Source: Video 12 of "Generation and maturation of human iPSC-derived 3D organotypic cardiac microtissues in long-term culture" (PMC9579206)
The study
The authors differentiate human induced pluripotent stem cells towards heart lineages in a flat layer, dissociate them on day 15, and let them aggregate without a scaffold in round-bottom low-attachment wells. They keep the 3D microtissues in long-term culture and test their composition, metabolism and response to drugs.

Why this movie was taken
It belongs to the set (Videos 9-14) for the doxorubicin experiment. Microtissues more than 50 days old were left untreated or given doxorubicin, a chemotherapy drug, at 0.1 or 1 µg/mL, and filmed daily for 6 days. The available text does not say which dose and day this file shows; from the order of the files, 0.1 µg/mL at the end of treatment is likely but not certain. One microtissue is filmed in transmitted light on a confocal microscope at 37 °C; there is no fluorescent marker, and grey levels show only how much light passes. Single panel. Recordings were about 15 s, equivalent to 60 frames per second. Scale bar 200 µm.

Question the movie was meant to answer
What are the shape and contractile activity of the microtissue under this condition, and how do they compare with the other doses and days?

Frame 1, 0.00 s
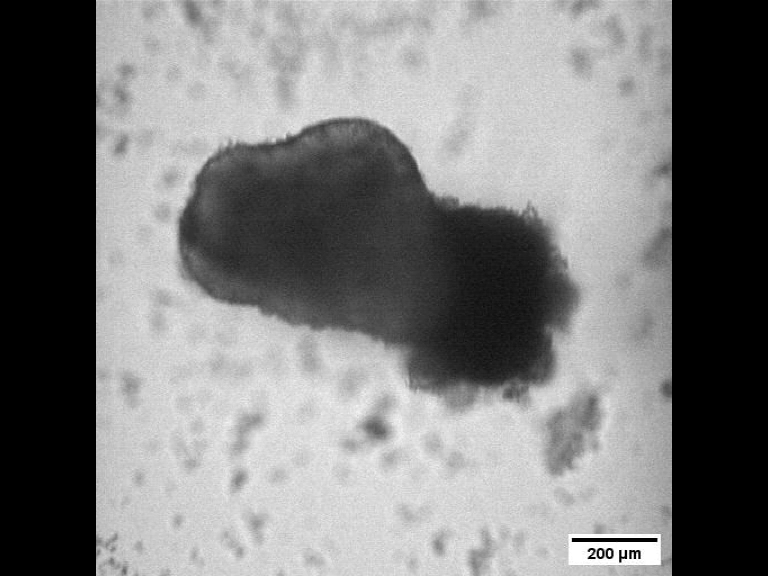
This microtissue is a self-assembled piece of human heart-like tissue, in which stem-cell-derived cardiomyocytes probably sit among non-muscle cells and the matrix they secrete. In such tissue, pacemaker-like cells depolarise spontaneously and the action potential spreads through gap junctions. Calcium entering each myocyte triggers further release from the sarcoplasmic reticulum, the sarcomeres shorten, and the tissue relaxes as calcium is pumped away. Doxorubicin is known to poison topoisomerase II, damage mitochondria and disrupt sarcomeres, so beating and tissue integrity both test its toxicity.

Here the microtissue has two unlike parts, together about 1 mm long. One lobe keeps a smooth, continuous, slightly translucent rim, which suggests cohesive surface cells. The other blocks nearly all light and has a ragged border with loosely attached clumps. It may be thicker, more compact or covered in dying cells; absorbance alone cannot separate these. Fragments and cell-sized particles lie around the tissue, consistent with shedding, which would fit drug injury but also occurs in old cultures, and the dose is not confirmed. Most of the mass still holds together. A single frame cannot show whether it beats, or whether both lobes contract as one; the following frames must show that.

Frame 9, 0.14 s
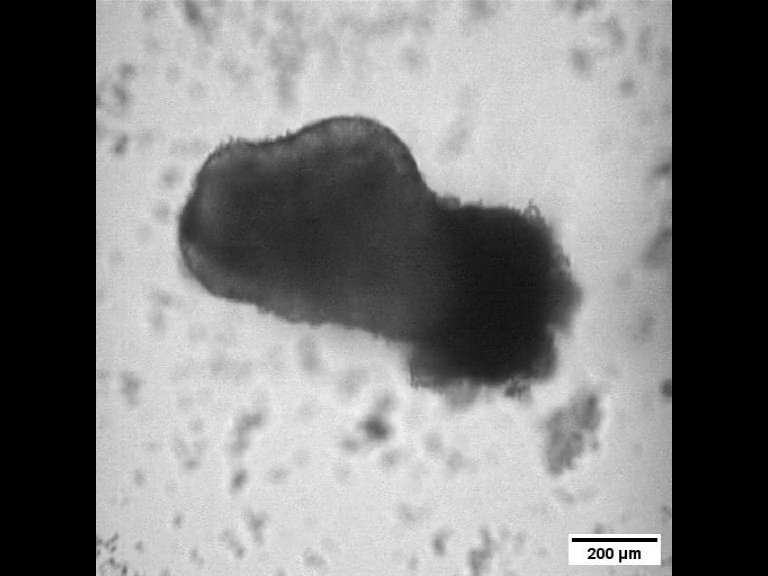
The microtissue is mechanically active: within 0.14 s its outline changes by roughly 5 to 10 µm while the shed fragments around it stay put, so the tissue itself moves, not the stage or medium. The smooth lobe's outer rim and opposite flank both shift the same way, the flank slightly more, while the ragged lobe slides outward along the long axis by about 5 µm and the far end of the smooth lobe moves only about 1 µm. The tissue thus lengthens by roughly 0.6% and narrows slightly, progressively and without reversal.

Such a fast, directed change fits part of a cardiomyocyte beat. Its phase is unclear: myocytes relaxing along the long axis, as calcium is pumped away, would lengthen the tissue, but so would shortening of myocytes running around it. The ragged lobe moves, yet the smooth lobe could be pushing it passively, so its own contractility remains unproven. Some excitable, force-generating muscle has probably survived; a full cycle is needed to confirm rhythmic beating.

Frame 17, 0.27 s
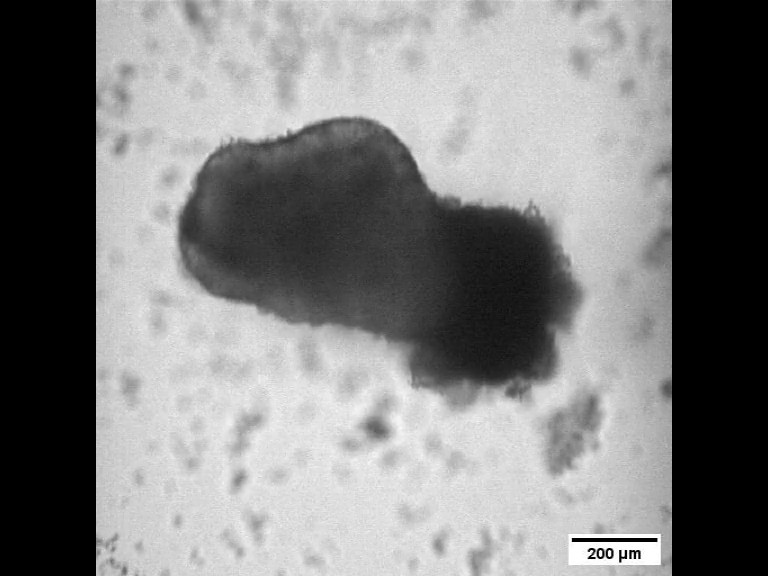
The microtissue's lengthening is over, but its body now swings sideways and begins to return. Until about 0.17 s the rim at the concavity and the ragged lobe's crest-side surface move outward by another 1 µm while the opposite flank draws in by a similar amount. The swing then reverses: by 0.27 s the crest has settled inward by about 2.5 µm and the concavity by about 2 µm, and the flank comes back by about 1 µm. The tip of the ragged lobe creeps outward by 1 µm at most, so the length hardly changes.

The quick change of length followed by a slower sideways return leans towards relaxation after a beat, when calcium is returned to the sarcoplasmic reticulum or extruded, crossbridges detach and stretched matrix settles. The sideways swing could be elastic recoil past the resting posture, or muscle on one side that contracts later or relaxes more slowly; the outline alone cannot separate these, and the phase is not yet fixed.

The lobes swing together and shed no new visible fragments, so the junction between them withstands this movement. Whether the ragged lobe generates force itself is still unresolved.

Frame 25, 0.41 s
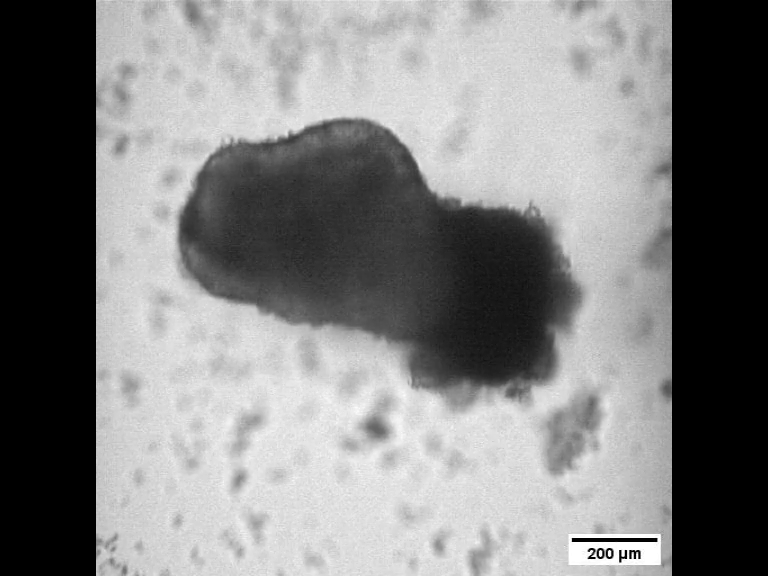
The microtissue continues its slow sideways return, and the movement is dying away. The domed crest of the smooth lobe settles inward by another 2.5 µm and the rim at the concavity and the crest-side surface of the ragged lobe by nearly 2 µm, while the opposite flank and the far side of the ragged lobe come back outward by about 1 to 1.5 µm. The long axis shortens by no more than about 1 µm, so the whole body is swinging back rather than changing length. No new beat starts.

A return that slows as it proceeds fits late relaxation: with most crossbridges probably detached, residual force decay and viscoelastic matrix would let the tissue creep towards its resting posture. A second, slowly relaxing group of myocytes would look similar, and a long contraction is less likely but not excluded. If the tissue is approaching rest, its pacemaker cells may be depolarising slowly towards threshold, which transmitted light cannot show. The next beat's direction will help settle the phase.

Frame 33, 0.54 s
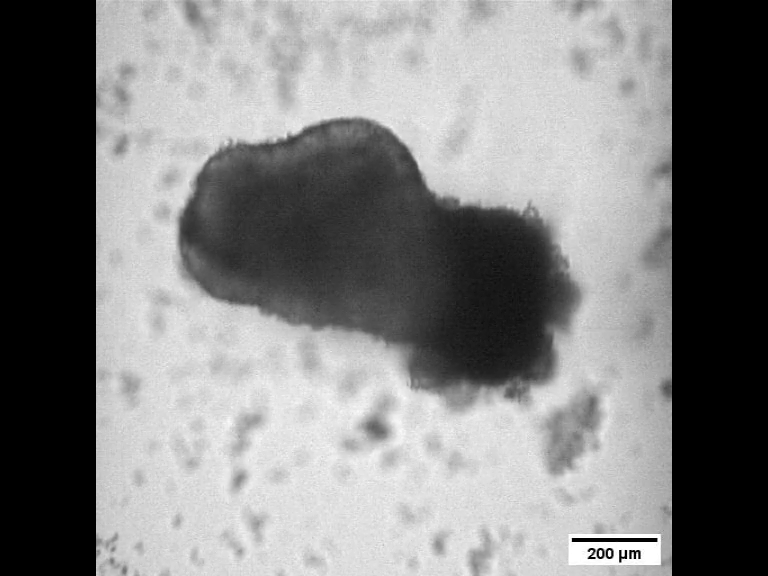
The microtissue begins a new beat. It stays nearly quiet until about 0.51 s, and by 0.54 s its movement has abruptly changed: the ragged lobe is drawn in along the long axis by about 3 to 4 µm and the far end of the smooth lobe gives about 1 µm towards it. The flank opposite the crest bulges outward by 4 to 5 µm, the rim at the concavity dents inward by almost as much and the crest begins to rise, while the loose fragments stay put.

This reverses the fast movement of the first 0.14 s, and shortening is expected when myocytes pull along the tissue, so the earlier slow phase was probably the approach to rest. Probably a new action potential has released calcium and crossbridges are pulling again. The tissue widens across the crest but mainly bends at the concavity, where both sides move the same way, so the pull is uneven. A release from held circumferential contraction is not excluded.

Both lobes start moving within about 0.03 s of each other, which fits good electrical or mechanical coupling, but the ragged lobe could simply be towed by the smooth one.

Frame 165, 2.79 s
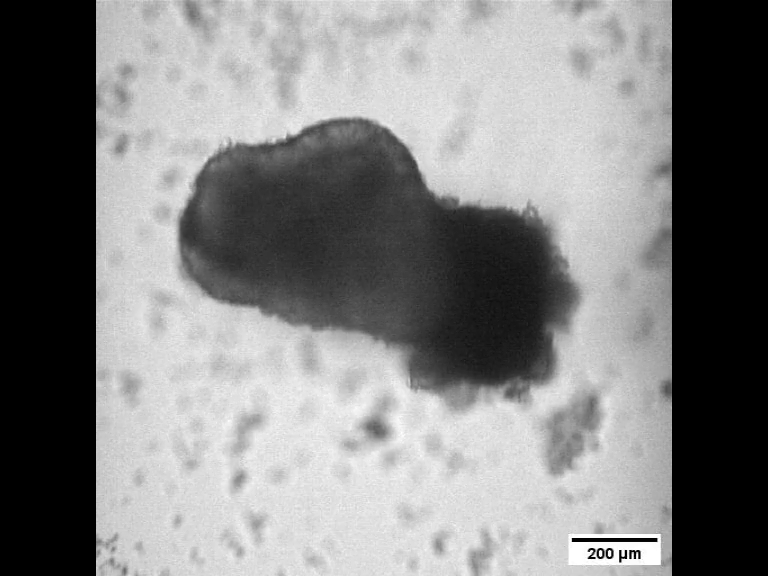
The microtissue is beating rhythmically, with four more contractions after the one that began near 0.54 s and no gap between them. The period is 0.55 to 0.56 s, or roughly 108 beats per minute if the labels are real time. Each cycle has two stages. First the tissue shortens and bends: the flank opposite the crest bulges by 5 to 6 µm and the tip of the ragged lobe is drawn in by about 5 µm, in a pulse only about 0.12 s wide at half its height. Then the body swings sideways, its crest moving outward by about 5 µm to a peak some 0.2 s after the beat begins, and drifts back over roughly 0.3 s.

The repeated brief shortening supports the contraction reading. Pacemaker-like cells are probably still driving calcium release and reuptake, with enough coupling for concerted movement. The later swing may be recoil of a body held mainly at its nearly still far end, or muscle that contracts later or relaxes more slowly.

The neck between the lobes and the attached clumps persist, so beating causes no visible detachment. Contractile function therefore survives whatever treatment was given, but the small amplitude alone cannot reveal drug injury, and the ragged lobe may still be moved passively.

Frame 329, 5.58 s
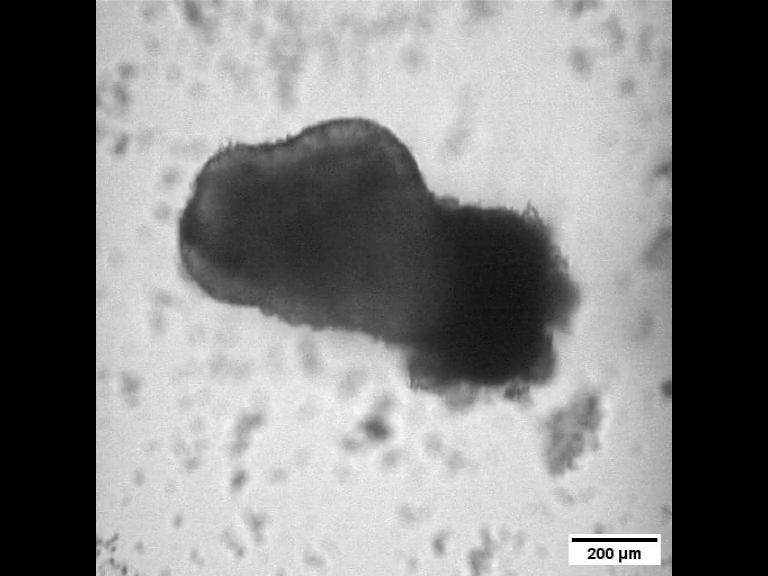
The microtissue keeps beating at an unchanged pace, with no visible sign of fatigue. Five more contractions follow one another every 0.55 to 0.56 s without a skipped or extra beat, and the flank's bulge stays at 5 to 6 µm each time. The ragged lobe's tip is drawn in by nearly as much, about 5 µm, and the sideways swing follows each shortening as before.

Such regularity suggests a stable dominant pacemaker region. The muscle probably also has enough ATP for crossbridge cycling and for calcium removal before each new beat. Mitochondrial injury by doxorubicin could still be present without stopping this small movement.

Around 4.3 s the ragged lobe's resting position slips by about 1 µm towards the flank side while the smooth lobe's crest hardly changes, and beat size is unaffected. This is probably a slight settling of the lobe at the neck or on the dish, not a change in force. Both lobes keep their borders and the clumps on the ragged lobe stay attached. The ragged lobe moves with every beat, but its own contractility is still unproven.

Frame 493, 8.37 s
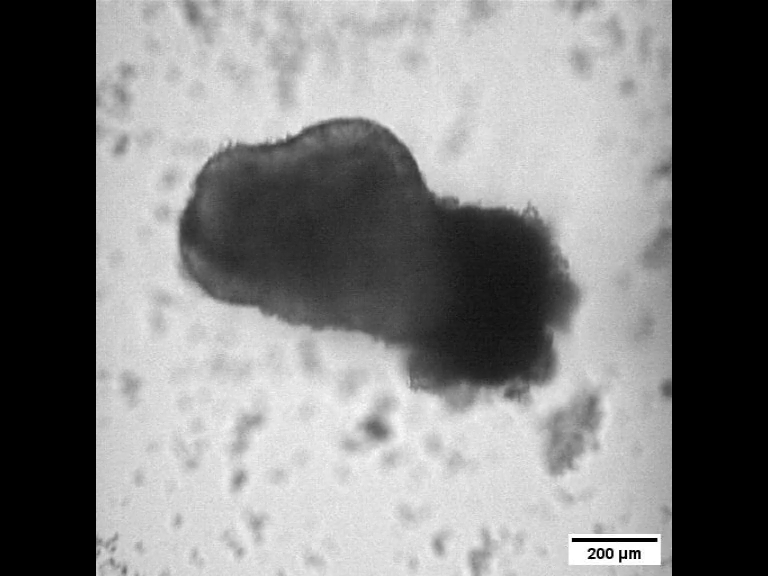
The microtissue is still beating in the same pattern, with no visible change in integrity after five more contractions at the same period. The flank opposite the crest bulges by 5 to 6 µm and is back within about 0.15 s, while the ragged lobe's tip is drawn in by about 5 µm. The body then swings towards the crest side and drifts back until about 8.30 s, and the next shortening has reached its peak by 8.37 s. The shed fragments stay in place.

The even spacing supports a steady pacemaker, and the return towards the same posture before each beat suggests that calcium is cleared well enough for the muscle to relax. A gradual contracture would probably have left the tissue more rounded or shortened, and none is visible, although 8 s tests only short-term stability. The rate, near 108 per minute by the labels, is fast for many stem-cell-derived heart tissues; human stem-cell-derived cardiac microtissues in one study beat spontaneously at 24 to 54 per minute (PMC4922542). It could reflect this tissue's own pacemaker, drug effects or playback timing, and without the control recording these cannot be separated.

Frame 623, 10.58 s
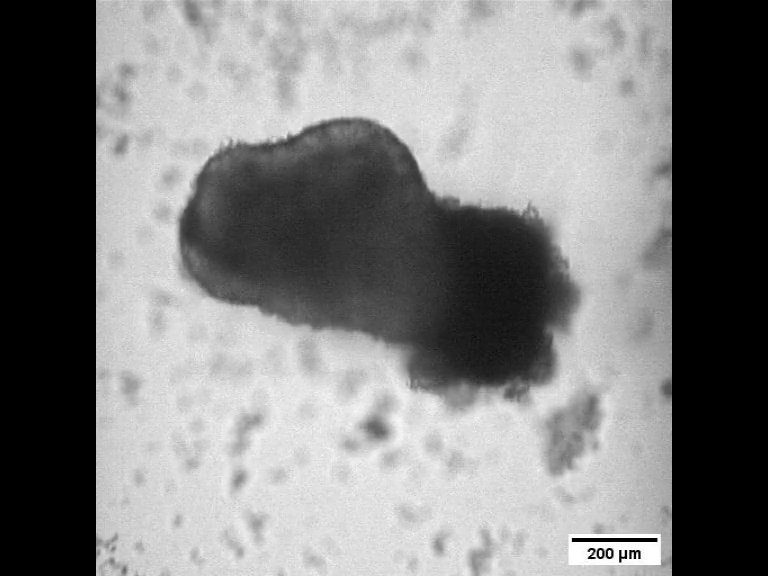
The microtissue continues its rhythmic beating without visible loss of shape or attachment over four more contractions. In each, the flank opposite the crest bulges by 5 to 6 µm and returns within about 0.15 s, the body swings towards the crest side and drifts back, and the next bulge is at its peak by 10.58 s. The attached clumps stay on the ragged lobe.

Because the outline returns to nearly the same position before each beat, the deformation is probably elastic: matrix and cell junctions store strain during contraction and help restore the resting shape as calcium is cleared. The ragged lobe moves almost as a single piece: its tip and its neck side are both drawn inward by about 3 to 4 µm along the axis, so most of the shortening, about 0.6% of the tissue's length, takes place in the smooth lobe. The active, compliant muscle therefore probably lies mainly there, with the ragged lobe weakly contractile, stiffer or simply towed. Over this short recording neither rhythm nor relaxation is visibly failing, but slower doxorubicin injury could only be judged against the other doses and days.

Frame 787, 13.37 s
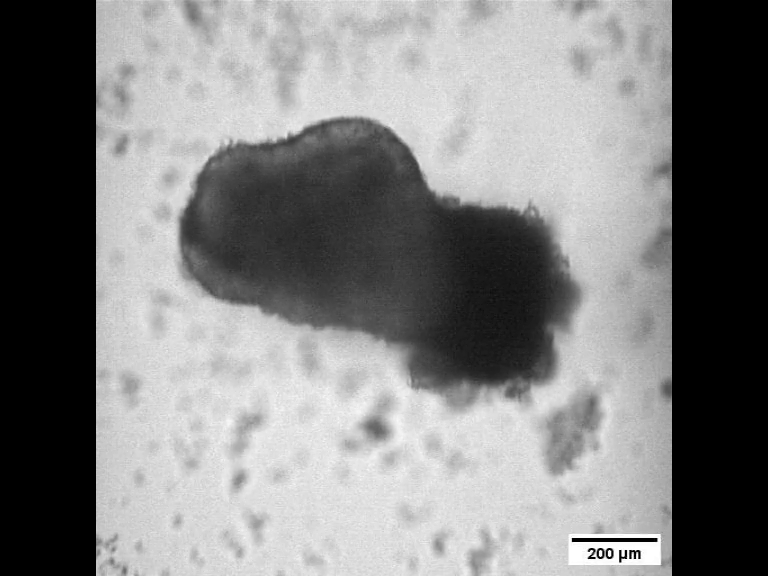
The microtissue keeps beating at the same rate and size, but its resting posture shifts. Over about three beats, up to 12 s, the whole body moves by about 2 µm towards the crest side and slightly towards the ragged end: the crest and the concavity rest farther out and the opposite flank farther in, while the loose fragments do not move. Both sides move the same way, so the tissue slips or rolls rather than tightening, which argues against contracture. Repeated beating may have walked an unattached tissue along the dish; a slow change of resting tension is possible but less likely.

Around that new posture five contractions follow at 0.55 to 0.56 s. Each still bulges the flank by 5 to 6 µm and draws in the ragged tip by 4.5 to 5 µm, so pacing and excitation-contraction coupling look stable.

If the brief shortening marks contraction, it takes about a fifth of each cycle, and the slower sideways return occupies most of the rest, leaving only about 0.1 s of near-quiet. Doxorubicin slows calcium reuptake in mouse hearts (PMC9764135), but no progressive slowing is visible here. Milder injury, or loss of force established before filming, remains possible, and only the untreated and higher-dose recordings can show whether this small movement is abnormal.

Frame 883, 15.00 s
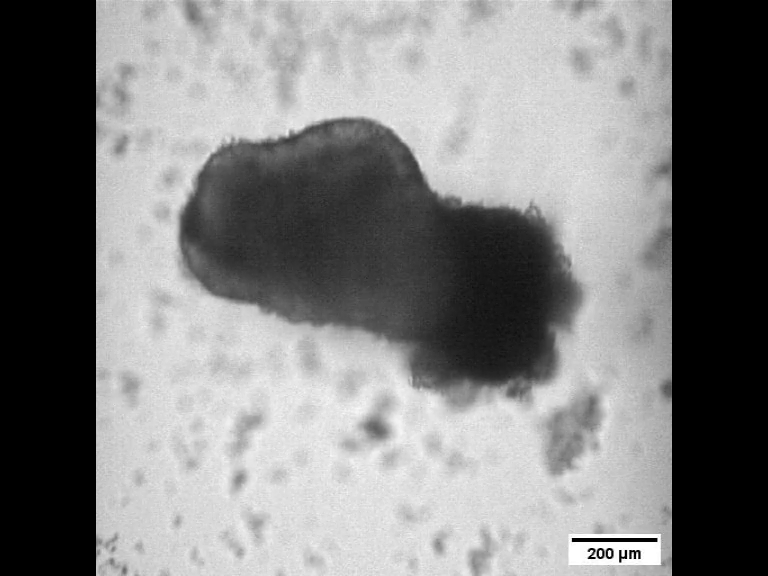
The microtissue ends the recording close to rest, at the brink of its next beat. After the contraction at 13.37 s it contracts twice more, near 13.95 and 14.49 s. After the last one the flank is back in by about 14.6 s, the crest and the ragged lobe's crest side swing outward to a peak near 14.66 s, and the tissue then drifts back until 15.00 s. At the 0.55 to 0.56 s period the next beat is due at about 15.01 s, so the missing bulge does not indicate a skipped beat.

Compared with the contracted state at 13.37 s, the flank now lies 4 to 5 µm inward and the tip of the ragged lobe about 4 µm outward, while the far end has moved only about 1 µm. This pairing of lengthening and narrowing supports calcium removal and crossbridge detachment between beats. The posture stays displaced towards the crest side, and the ragged lobe creeps slightly farther that way, with no loss of beat size.

Beating neither slows visibly nor sheds tissue. Pacing and contraction survive whatever treatment was given, but whether doxorubicin weakened them needs the untreated recording.

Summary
This microtissue behaves as a small, self-paced heart muscle. Pacemaker-like cells probably trigger each beat, gap junctions spread it, and calcium release and reuptake drive shortening and relaxation. It begins near a contracted state at 0.00 s, has lengthened again by about 0.14 s, drifts back sideways until about 0.5 s and contracts again from 0.51 to 0.54 s. Including the opening one, 27 contractions follow one another every 0.55 to 0.56 s (roughly 108 per minute), with no skipped beat, rate change or fading amplitude.

Each beat has two stages. A brief one, about 0.12 s wide, shortens the tissue by roughly 0.6% and bends it: the flank bulges by 5 to 6 µm, the concavity dents inward and the ragged lobe is drawn in by about 5 µm. A slower sideways swing towards the crest side follows, by 4 to 5 µm at the crest and ragged lobe, peaking about 0.2 s after onset and fading over 0.3 s. Between about 10.3 and 12 s the resting tissue also shifts by about 2 µm towards the crest side and stays there, without change in beating. No new shedding is visible. Calling the brief stage contraction remains an inference.

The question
Partly answered. Under this condition the microtissue is two-lobed, about 1 mm long, with one smooth-edged lobe and one dense, ragged lobe surrounded by fragments. It beats regularly, with small, uneven deformation: compare 0.00, 2.79 and 10.58 s (contracted) with 0.41 and 15.00 s (relaxed, the latter slightly displaced). Contractile function survives this treatment, whichever it was.

Other recordings of the series give some context, though their doses and days are also unconfirmed. Videos 9, 10, 11 and 13 beat at about 103 to 120 per minute and Video 14 at about 77, so this rate is not exceptional. Video 9 shows a similar two-lobed tissue, perhaps the same one, with larger movement; Videos 13 and 14 look more ragged and move less. If Videos 9 to 11 and 12 to 14 are matched sets from two days, this tissue could even be the untreated one. The ragged border and small shortening therefore cannot be attributed to doxorubicin, and outline movement does not measure force.

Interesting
First, the two lobes may differ in cell composition or injury. The ragged lobe moves with each beat almost as one piece and may simply be towed. The structural difference is clear; its cause is not. Calcium imaging of both lobes, then troponin, vimentin and cleaved-caspase staining of sections, would test this.

Second, shortening and sideways swing are separated by about 0.15 s. The sequence recurs in every beat; its cause is a guess. Unevenly placed muscle, a later or slower-relaxing region, or elastic recoil about the nearly still far end could produce it. Calcium imaging with 3D strain mapping, blebbistatin and sarcomere staining in the same tissue could separate these.

Third, the resting shift after 10.3 s moves both sides of the tissue the same way while the surrounding fragments stay still. Slipping or rolling of an unattached tissue is likely, a change of resting tension less so. Longer recordings of a gently anchored tissue, with calcium imaging, would tell them apart.

